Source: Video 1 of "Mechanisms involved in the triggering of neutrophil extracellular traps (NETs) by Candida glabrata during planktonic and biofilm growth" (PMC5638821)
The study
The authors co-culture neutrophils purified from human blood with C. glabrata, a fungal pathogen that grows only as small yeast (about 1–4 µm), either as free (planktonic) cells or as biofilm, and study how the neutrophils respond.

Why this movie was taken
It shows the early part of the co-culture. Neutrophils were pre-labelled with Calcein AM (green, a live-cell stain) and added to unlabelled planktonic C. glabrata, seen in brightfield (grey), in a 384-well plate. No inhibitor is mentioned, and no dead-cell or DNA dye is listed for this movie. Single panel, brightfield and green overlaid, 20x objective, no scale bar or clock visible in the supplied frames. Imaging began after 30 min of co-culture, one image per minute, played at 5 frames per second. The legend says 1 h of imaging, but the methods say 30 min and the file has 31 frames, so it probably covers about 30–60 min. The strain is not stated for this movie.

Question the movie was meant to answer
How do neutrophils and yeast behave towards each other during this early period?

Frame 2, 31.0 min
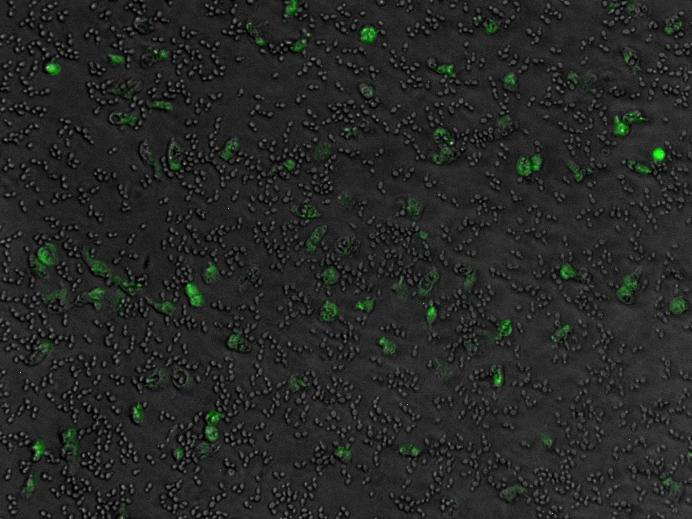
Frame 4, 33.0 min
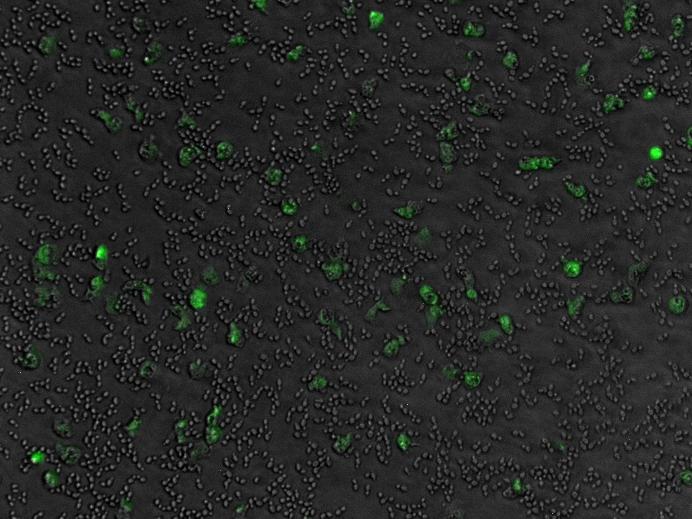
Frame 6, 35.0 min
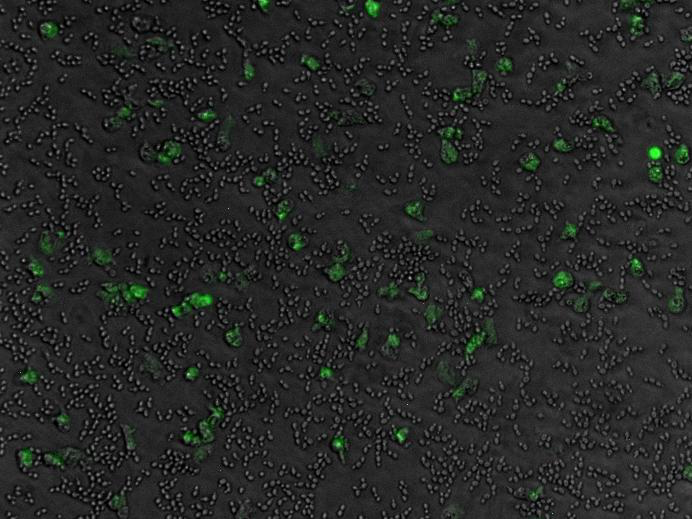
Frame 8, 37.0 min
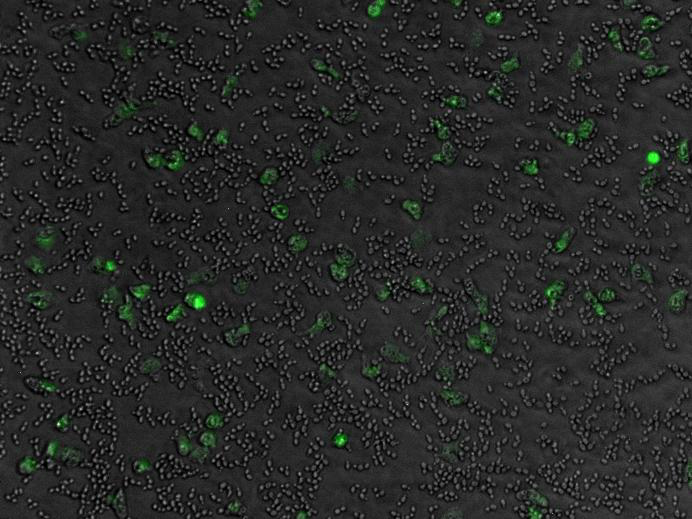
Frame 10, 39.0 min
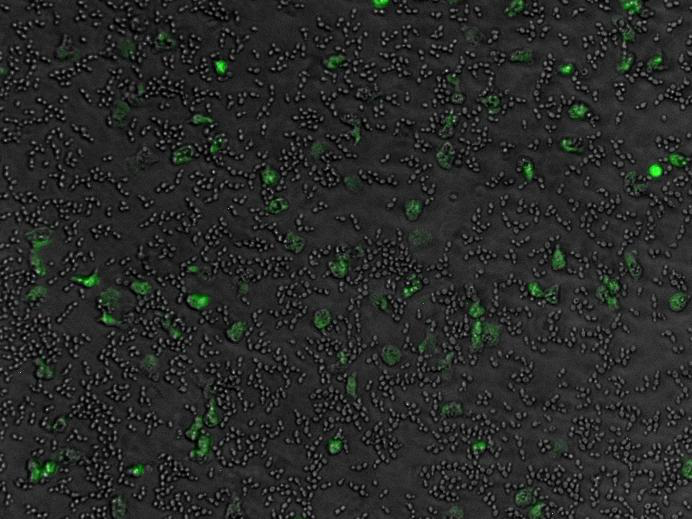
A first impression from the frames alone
Free yeast nearly double among active neutrophils, faster than ordinary budding if the clock is right. Seen: free yeast thicken steadily and rise about 1.9-fold in 30 one-minute frames, accelerating late, mostly next to existing yeast. Known: C. glabrata usually needs about an hour to double. Inference: the interval may really be about two minutes (the legend gives 1 h), or many cells may bud in synchrony after a change of medium, or yeast may settle or roll into groups, or neutrophils may release some. Each reading changes the biology: a wrong clock would halve every neutrophil speed, while true growth means engagement by about 80 neutrophils does not visibly slow the population.

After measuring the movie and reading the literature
Yeast still sinking into view, not fast doubling
Free yeast in view double in 30 minutes, probably in large part because yeast are still sinking to the bottom of the well, so the rise cannot be read as growth among neutrophils.

What cannot be shown comes first. No well holds yeast alone, no movie steps through depth, and loose yeast cannot be followed as mothers and buds at one frame per minute. The shares of budding and arrival in Video 1 therefore remain an estimate.

The rise itself is real: 2,344 to 4,864 yeast bodies between frames 2 and 31, x2.08, and x1.9-2.25 at neighbouring cut-offs. A late acceleration is not supported: the per-cell rate falls in the last third at all four cut-offs, although at one of them an exponential fits better than a line.

The clearest evidence that yeast arrive comes from Video 4, where engulfment is blocked. Its floor begins almost bare and fills. With focus steady, bodies rise from 71 to 488 in 44 minutes and from 71 to 228 in the first 16, far beyond any budding rate. The lowest, noisiest cut-off gives only x2.8. Video 2, two hours later in co-culture, is almost flat, 1,865 to 1,917, with its textured area up 10%.

In Video 1 itself, 16 yeast or small groups appear in gaps that were empty a minute earlier, a rate of 249 per mm2 per minute (95% 142-404) against 15 (3-43) in Video 2. About 5 of the 16 enter as dim, out-of-focus shapes, about 4 are sharp new cells in a gap, and about 7 might be sideways moves. Scaled up, they account for about a third to 60% of the rise. That yeast arrive is seen; that gravity brings them is inferred from the focus change, the timing across movies and a Stokes estimate of hours to settle.

One test I first leaned on has been withdrawn. Local gain does not depend on local density (slope 0.00, CI -0.33 to 0.31), but simulated budding gives 0.43, 0.23 or -0.03 depending on how far yeast wander, so budding is not excluded. C. glabrata can double in 40-50 minutes (PMC5440053), enough for up to half the rise. The two-minute clock is unlikely on the Methods and the sister movies' frame numbers, but my independent check failed.

The paper does not report this. It lets yeast settle before neutrophils in another assay, with no such step stated for imaging. Settling-limited dose in wells is known (PMC3012653). What is left is a caution for these movies: the yeast dose at the floor changes during Videos 1 and 4, and Video 1 cannot say whether neutrophils slow yeast growth. A yeast-only well filmed through depth would decide the split.

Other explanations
Budding alone, about 7%; budding as more than half, about 30%. For: many doublets; young C. glabrata doubles in 40-50 min (PMC5440053), giving about x1.5 in 30 min; exponential fit at one cut-off. The tile test does not exclude it: in simulated pure budding with motion and crowding the expected slope is 0.43 for 10 um of wander (outside the observed CI), 0.23 for 20 um and -0.03 for 35 um (both inside it); half-and-half fits too. Against: needs about 27 min doubling; does not explain yeast entering from out of focus or Video 4.
Two-minute clock, about 7%. For: legend says 1 h. Against: Methods say 60 s for 30 min, text says 30-60 min; 31 frames also in Video 2 (2.5-3 h) and 61 in the 1-h Video 4. Untested independently.
Focus or contrast alone, about 3%: visible by eye as true crowding.
Release from neutrophils as main source, under 2%: about 2,500 new bodies over about 80 neutrophils (first reader's count).
Net sideways inflow as main source, under 5%: all 15 large tiles gain alike (CV 0.12).

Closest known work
Nearest: PMC3012653 (passages opened), ISDD model: the dose reaching cells at the floor of a well depends on particle size, density, liquid height and time through Stokes settling. Same principle; it treats nano- and micron-sized particles, not yeast with phagocytes.
PMC5440053 (passages opened): C. glabrata doubles in 45-50 min when young. Sets the ceiling for budding.
PMC3316538 (passages opened) and PMC4238376 (passages opened): Candida with phagocytes over time; no settling measurement in the passages read.
Left as new: only the remark that this paper's early movies appear to be filmed while yeast are still arriving.

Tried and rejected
Tile test as proof against budding: withdrawn after simulation. Brownian motion as a clock: failed, few isolated yeast and heavy tails. First arrival test: one event per movie, too strict. First detector: noisy at low threshold, and its script did not reach Video 2. Frame-to-frame registration: near-zero shift but fixed camera spots may bias it. Absolute yeast load: not used, because about 80 neutrophils (first reader's count) exceeds the roughly 27 I estimate from the stated concentration. Lineage tracing: not possible at this frame rate.

